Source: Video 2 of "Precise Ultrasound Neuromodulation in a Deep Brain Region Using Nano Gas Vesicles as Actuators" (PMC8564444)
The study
The authors apply low-intensity 1.0 MHz ultrasound to neurons in culture and in the mouse brain together with gas vesicles (GVs), hollow gas-filled protein nanostructures from cyanobacteria, and test how cells respond.

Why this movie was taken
Ultrasound with gas-filled particles can open pores in cell membranes, so calcium and membrane integrity were imaged together. Primary cortical neurons from embryonic rats, with GVs in the medium, receive 0.20 MPa ultrasound. Green is Fluo-4 AM, a calcium dye that brightens when calcium rises. Red is propidium iodide (PI) in the bath, a dye that intact membranes exclude and that marks cells with permeable membranes. Single merged panel, epifluorescence. Methods give 1 Hz imaging illumination, but this movie's frame interval, the moment of ultrasound and the scale bar length are not stated; no clock is printed.

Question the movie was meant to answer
Do calcium signal and PI signal in the neurons change over the recording, and if so when and where?

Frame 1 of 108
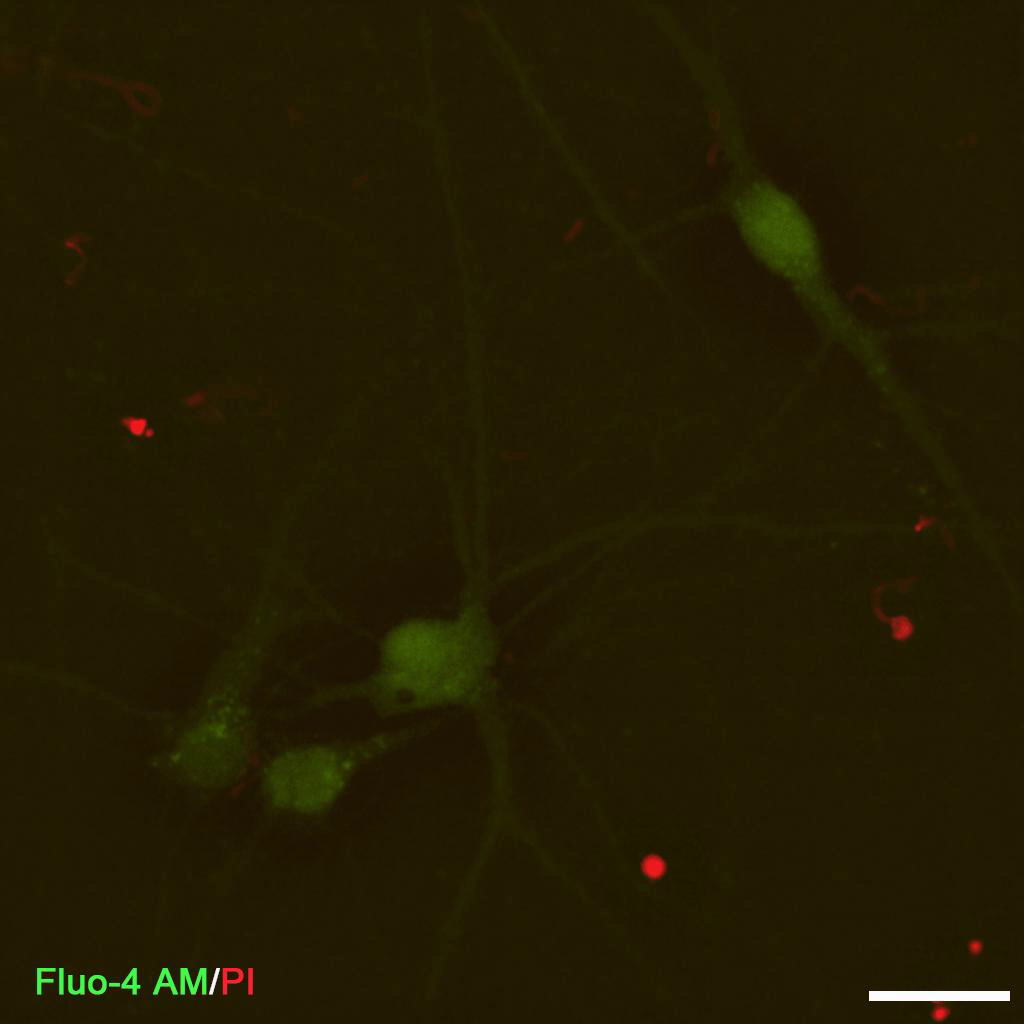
These cultured cortical neurons appear to be at rest, with low cytosolic calcium and intact membranes. A neuron normally holds free calcium around 100 nM against millimolar levels outside, using pumps and exchangers, so opening channels or tearing the membrane lets calcium rush in. Four cell bodies show modest, even Fluo-4 signal: a large multipolar neuron whose dendrites fan outward, an elongated neuron with thick processes at opposite poles, and two smaller somata beside the multipolar cell. Their thin processes are barely visible, probably because they hold little dye. The bright specks in the two smaller somata are probably dye trapped in organelles rather than local calcium signals.

None of the four somata has a PI-stained nucleus, so their membranes exclude the dye. PI instead marks compact bodies and curled threads between the cells, probably nuclear remnants and DNA from cells that died earlier in culture; these predate whatever follows in the recording.

The gas vesicles are unlabelled and cannot be seen here. Ultrasound acting on them could deform the membrane and gate channels, or puncture it. A calcium rise without nuclear PI would argue against lasting, large pores; both together would point to membrane damage. The timing of the ultrasound is not given, so I take this as a provisional baseline.

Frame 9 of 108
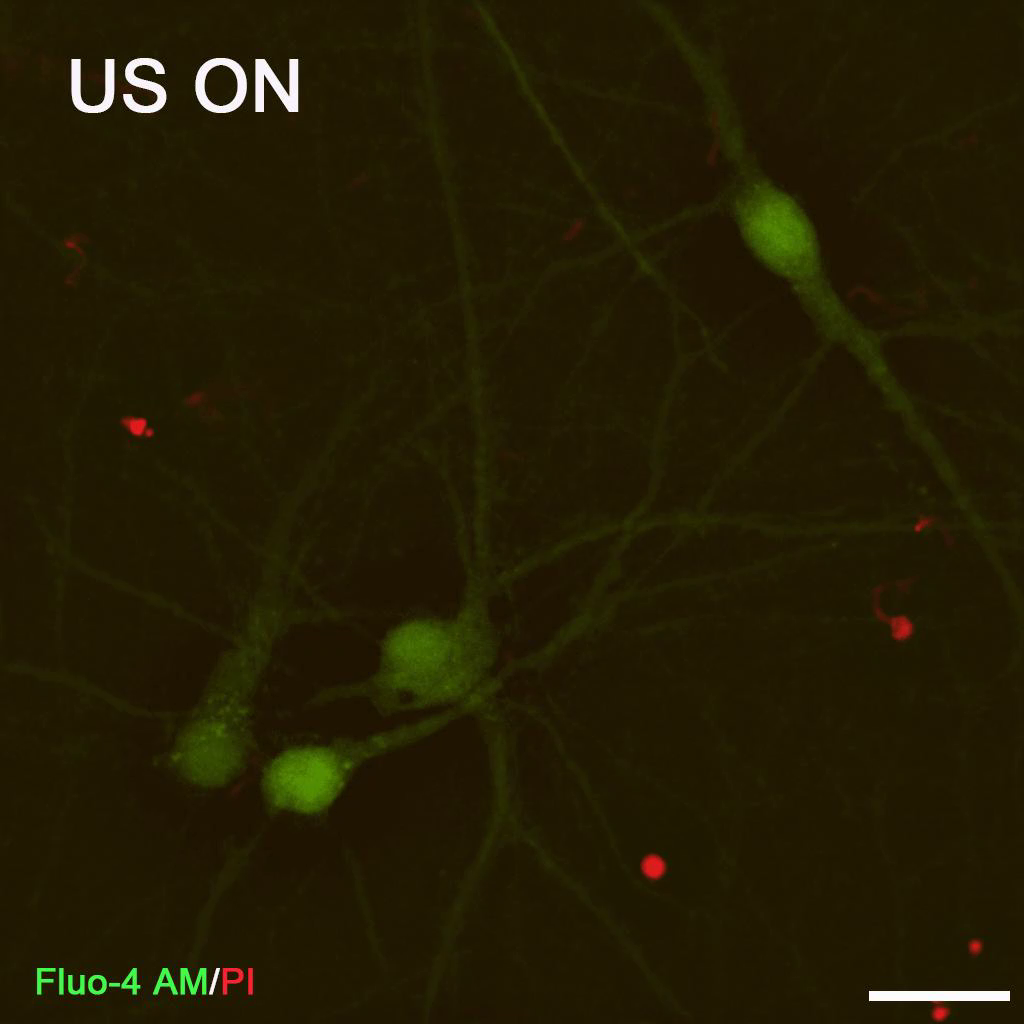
Calcium rises in all four neurons as ultrasound comes on, within a single frame step. Until then Fluo-4 falls by about a third in the multipolar and elongated neurons but by less than a tenth in the two smaller somata. Bleaching should be more even, so the two larger cells were probably still clearing an earlier calcium load. At onset the small round neuron brightens most, about threefold above background; its left-hand neighbour and the elongated neuron more than double, and the multipolar soma responds least in proportion. Dendrites and fine neurites brighten about threefold too, so calcium climbs in processes as well as somata. Their earlier dimness therefore reflected low calcium as much as the scarce dye I suggested.

PI-marked debris does not brighten, which argues against an illumination change. No neuronal nucleus takes up PI, so there is no sign of large pores yet, although PI staining can lag calcium entry.

Calcium probably enters through mechanically gated channels, with depolarization then opening voltage-gated ones, as found for cortical neurons under focused ultrasound without GVs (PMC8789820). Synaptic spread or small, brief pores could also contribute, and this frame spacing cannot separate them.

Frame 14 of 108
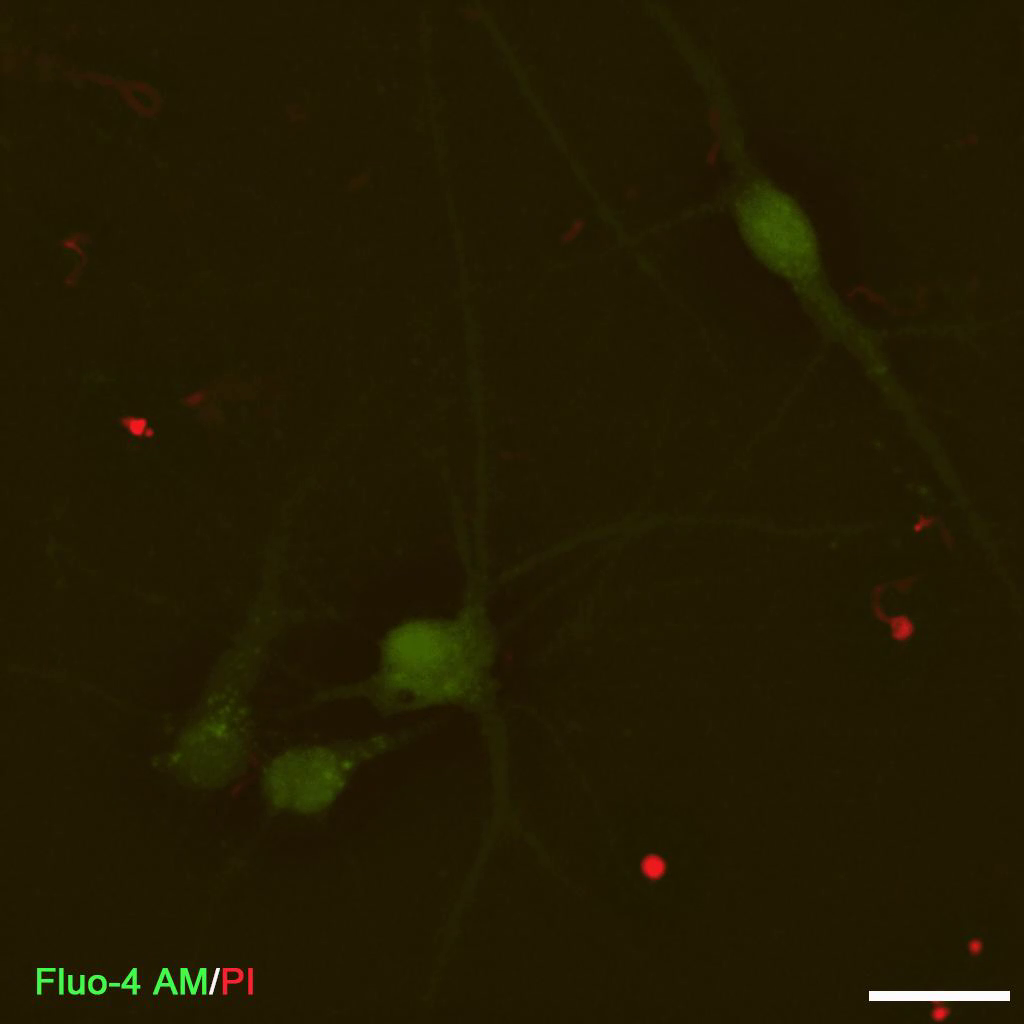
The neurons clear the calcium that entered at ultrasound onset, but not all on the same schedule. Fine neurites lose more than half of their rise in one frame, and the left-hand neighbour about 70%. The small round neuron takes about two frames to lose half. The multipolar soma instead keeps brightening for two more frames, with no new ultrasound label, and only then declines. That order partly fits geometry, since thin processes have much membrane, and so many pumps and exchangers, per unit volume. The multipolar cell's later peak probably needs something more, such as calcium-induced release from the ER or continued firing. Plasma-membrane calcium pumps, sodium-calcium exchange and uptake into the ER probably share the clearance.

A rounded zone in the multipolar soma, probably its nucleus, is brightest, but it rises and falls together with the surrounding cytosol. That fits Fluo-4 responding more brightly in the nucleus better than slow nuclear clearance; in hippocampal neurons calcium crosses the nuclear envelope freely (PMC1950097).

Specks stand out again in the two smaller somata as the cytosol dims, supporting dye trapped in organelles. No neuronal nucleus has taken up PI. Recovery without PI entry argues against large, persistent pores, though small pores that resealed quickly remain possible.

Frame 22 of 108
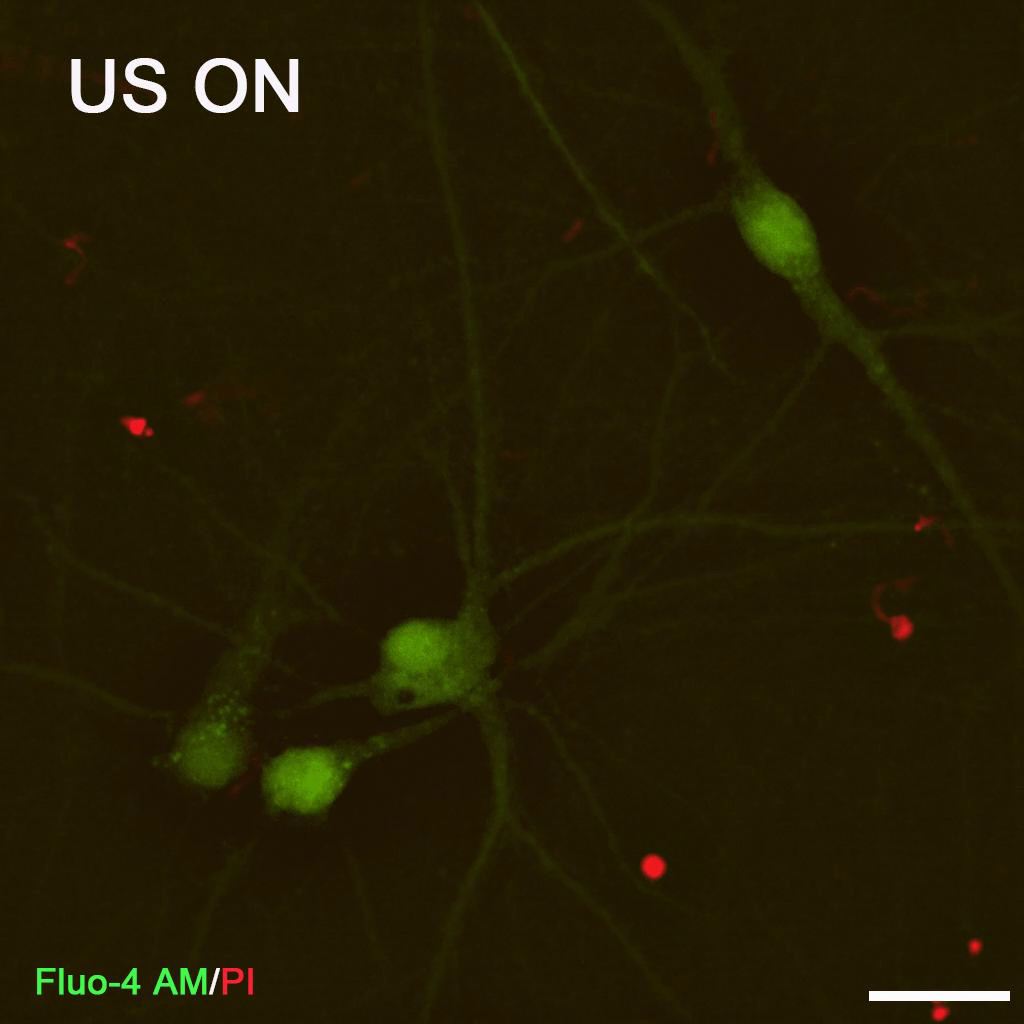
The neurons answer two further ultrasound exposures with calcium transients, so the first influx left the response mechanism working. They first clear most of the earlier load, until even the multipolar cell's presumed nuclear zone nearly blends into its soma. Fluo-4 then jumps in somata and neurites within one frame step as ultrasound returns, decays, and jumps again four frames later. The small round neuron's first jump matches its original response almost exactly. This locking to ultrasound makes spontaneous firing an unlikely cause.

The second jump starts before the somata have fully recovered, so calcium adds to what remains. The multipolar soma again keeps climbing over the frames between exposures, so little of its rise falls on the second label itself. Fine neurites rise less each time, about three quarters and then half of their first response, perhaps through incomplete channel recovery. The left-hand neighbour looks dimmest, but it starts from a low level and nearly doubles at each exposure, so it is not a poor responder.

PI-marked debris brightens by roughly a tenth, gradually and not in steps with ultrasound. More dye binding, or a small imaging drift, could explain this. No neuronal nucleus gains PI after these repeats, which favours channel entry over lasting pores, without excluding small, quickly resealing ones.

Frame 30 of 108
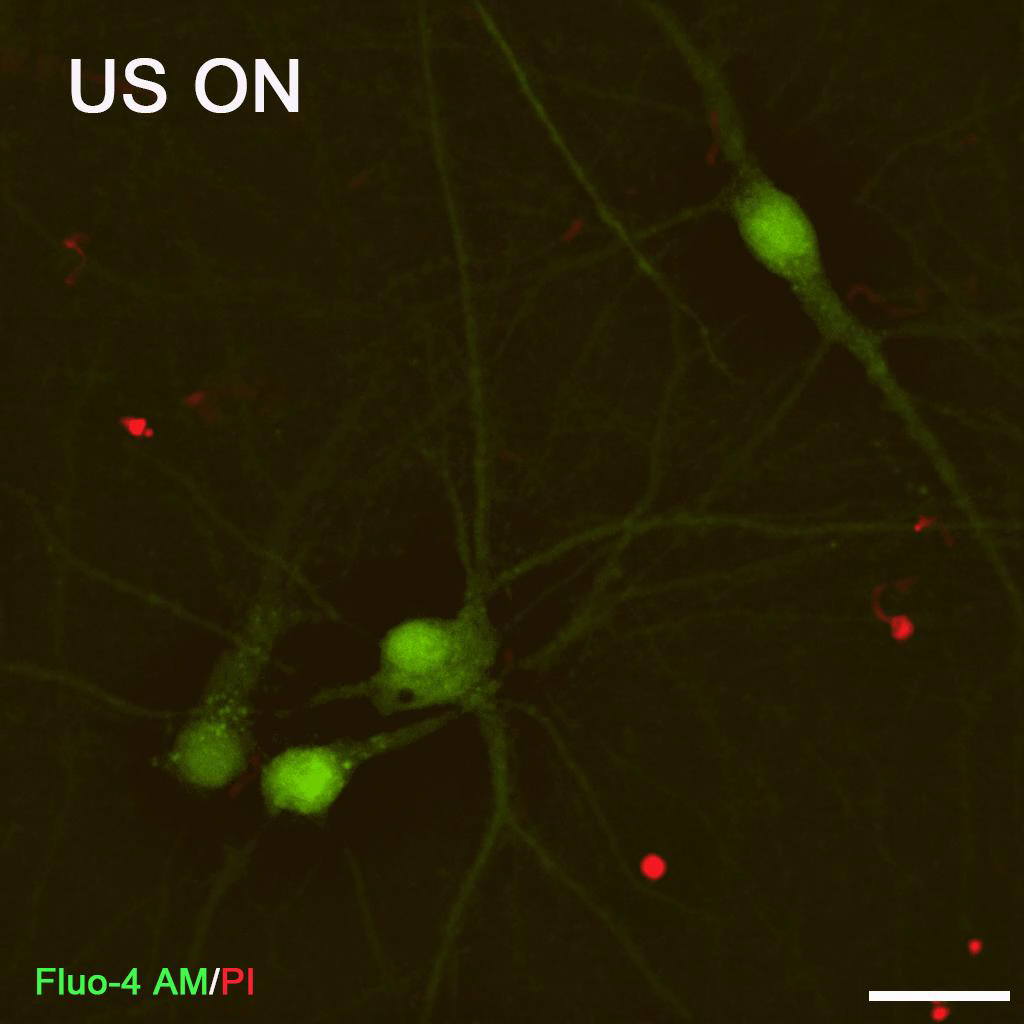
The neurons now take in calcium faster than most of them can clear it, because ultrasound returns every four frames. Two more transients rise within a frame step and then decay only in part. Between one pre-exposure frame and the next, the level left behind rises by about 70% in the small round neuron, by nearly half in the elongated one, and clearly in the multipolar soma and the neurites. Calcium is thus summing in several cells. The left-hand neighbour clears best and returns close to the same low level.

In the multipolar neuron, cytosol and presumed nucleus again brighten together two frames after the first label, with no new exposure, while fine neurites have already dimmed. This repeated delay suggests a slower source in that cell, probably ER release or prolonged firing, and not calcium held only in the nucleus.

Fine neurites respond strongly to the first exposure and about half as much to the second, which weakens my suggestion of incomplete channel recovery; variable drive, or sampling at different points of a fast transient, may contribute.

PI-marked debris brightens by about another 15% without a step at either label. If this is imaging drift, it could inflate Fluo-4 slightly, but the neurons' residual signal rises far more. Neuronal nuclei still exclude PI, so repeated influx has not left membranes detectably permeable to the dye.

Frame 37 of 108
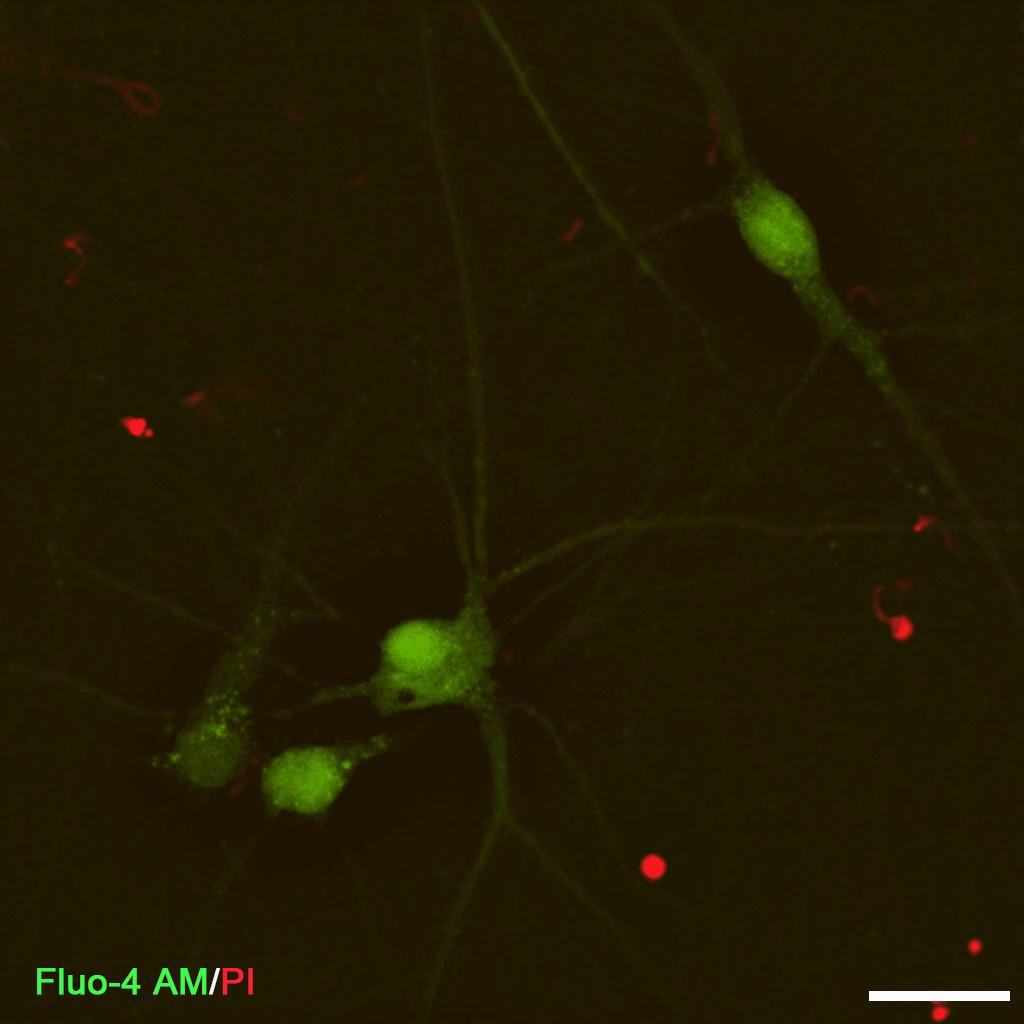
The neurons take in calcium at one more ultrasound exposure, four frames after the last, and are clearing it again. On that label the small round neuron brightens by nearly half above background, the left-hand neighbour almost doubles and fine neurites brighten modestly. The multipolar soma does not rise with the label but gains slightly two frames later, as after earlier exposures.

The small round neuron then falls back to the level it had just before this exposure, and its process fades to a short, speckled stub. Its calcium has therefore stopped building up from cycle to cycle: what enters at each exposure is now cleared before the next, perhaps because pumps and exchangers work faster at higher calcium. The elongated neuron and the fine neurites end slightly below their earlier residue, so repeated influx has not exhausted clearance. The left-hand neighbour is again dimmest, with its trapped-dye specks exposed.

No neuronal nucleus has gained PI, and the slow brightening of PI-marked debris is levelling off. Sustained dye exclusion further disfavours lasting large pores, but cannot identify the entry route.

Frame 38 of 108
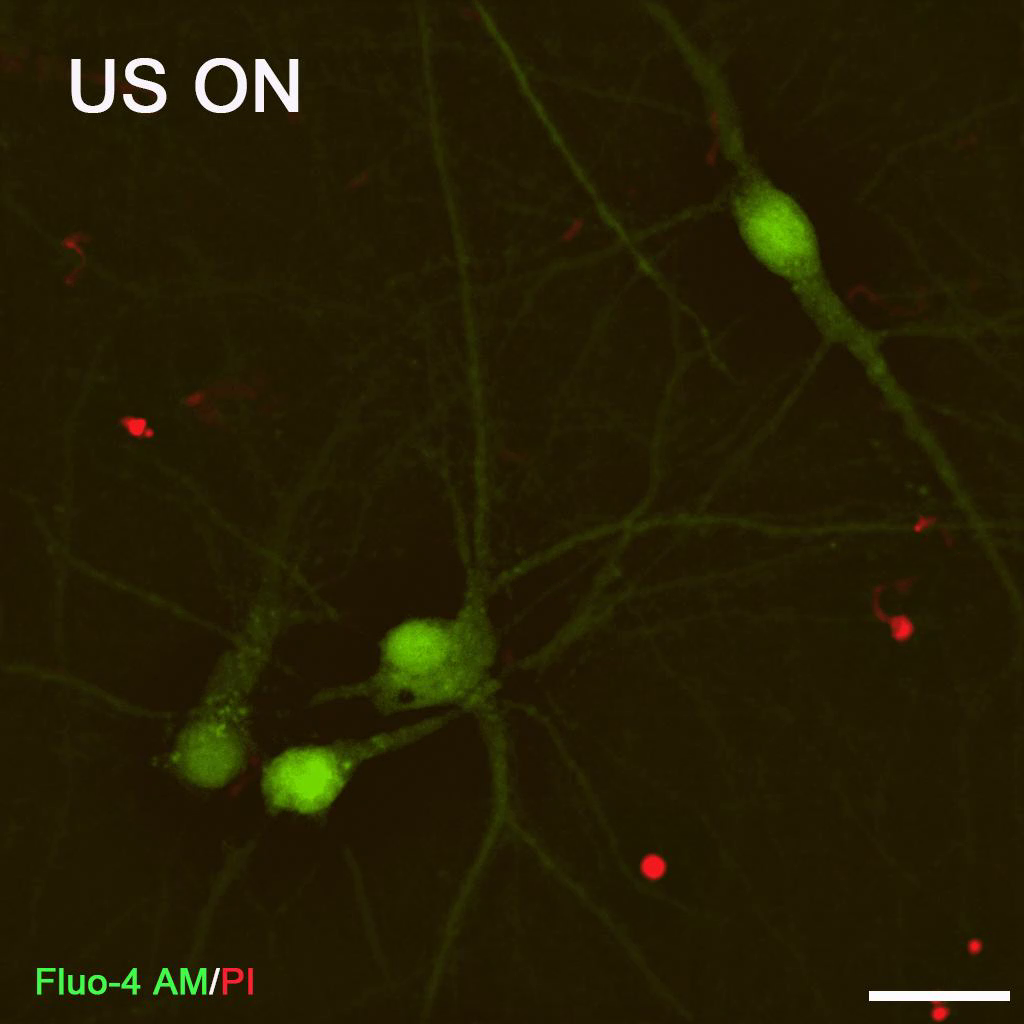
The neurons take in calcium again as ultrasound returns, so the pathway still responds after the preceding recovery. Within one frame step, fine neurites reappear across the field, including some not traceable to any of the four somata. Such a widespread rise fits a shared ultrasound drive, although fast synaptic spread could hide within one frame step.

The small round neuron becomes the brightest soma, and its process fills with signal as far as the base of the multipolar cell. Its short, speckled stub was therefore a low-calcium appearance, not retraction. The multipolar soma barely changes while its neurites brighten, probably because influx raises calcium faster in thin processes with more membrane per volume. The left-hand neighbour more than doubles from its low level, in proportion the largest somatic response here.

Neuronal nuclei still exclude PI and the existing PI-marked debris does not brighten, so this influx occurs without detectable lasting permeability, though delayed staining remains possible.

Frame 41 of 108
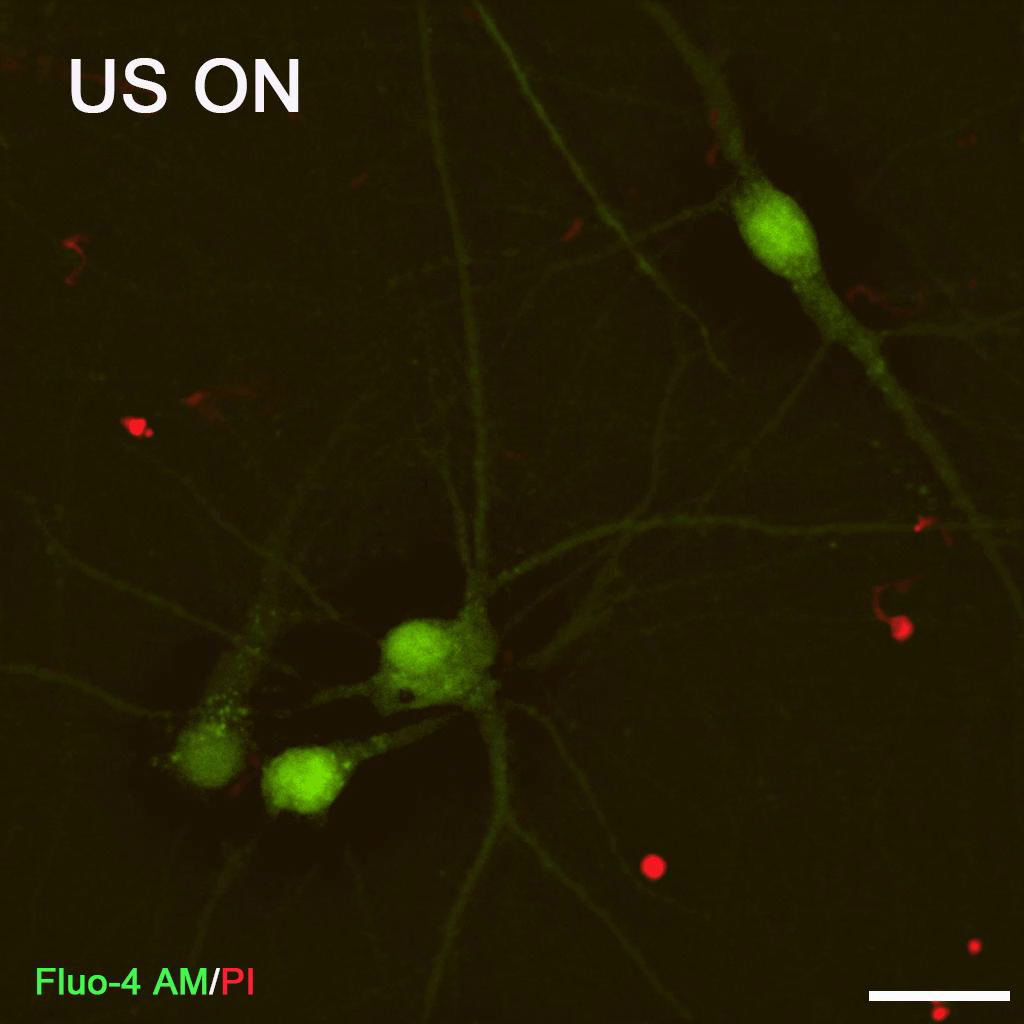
The neurons begin to clear the last transient, then take in calcium again at the next ultrasound exposure, only three frames after the previous one. In the first frame, fine neurites lose about 60% of their rise and the left-hand neighbour dims by a similar share. Faint neurites then brighten very slightly without a label, while the somata go on dimming. Under the label, Fluo-4 rises in the small round neuron, its left-hand neighbour and the elongated neuron within one frame step.

These somatic rises are a little under half of those at the previous exposure, and fine neurites gain only about a seventh as much. The shorter gap probably matters: channels may not have recovered, and calcium was still high when this exposure began. The multipolar soma again changes little.

The slight neurite rise before the label may be spontaneous or synaptic activity; it is far smaller than the labelled response and does not explain it. No neuronal nucleus has gained PI, so there is still no sign of lasting permeability.

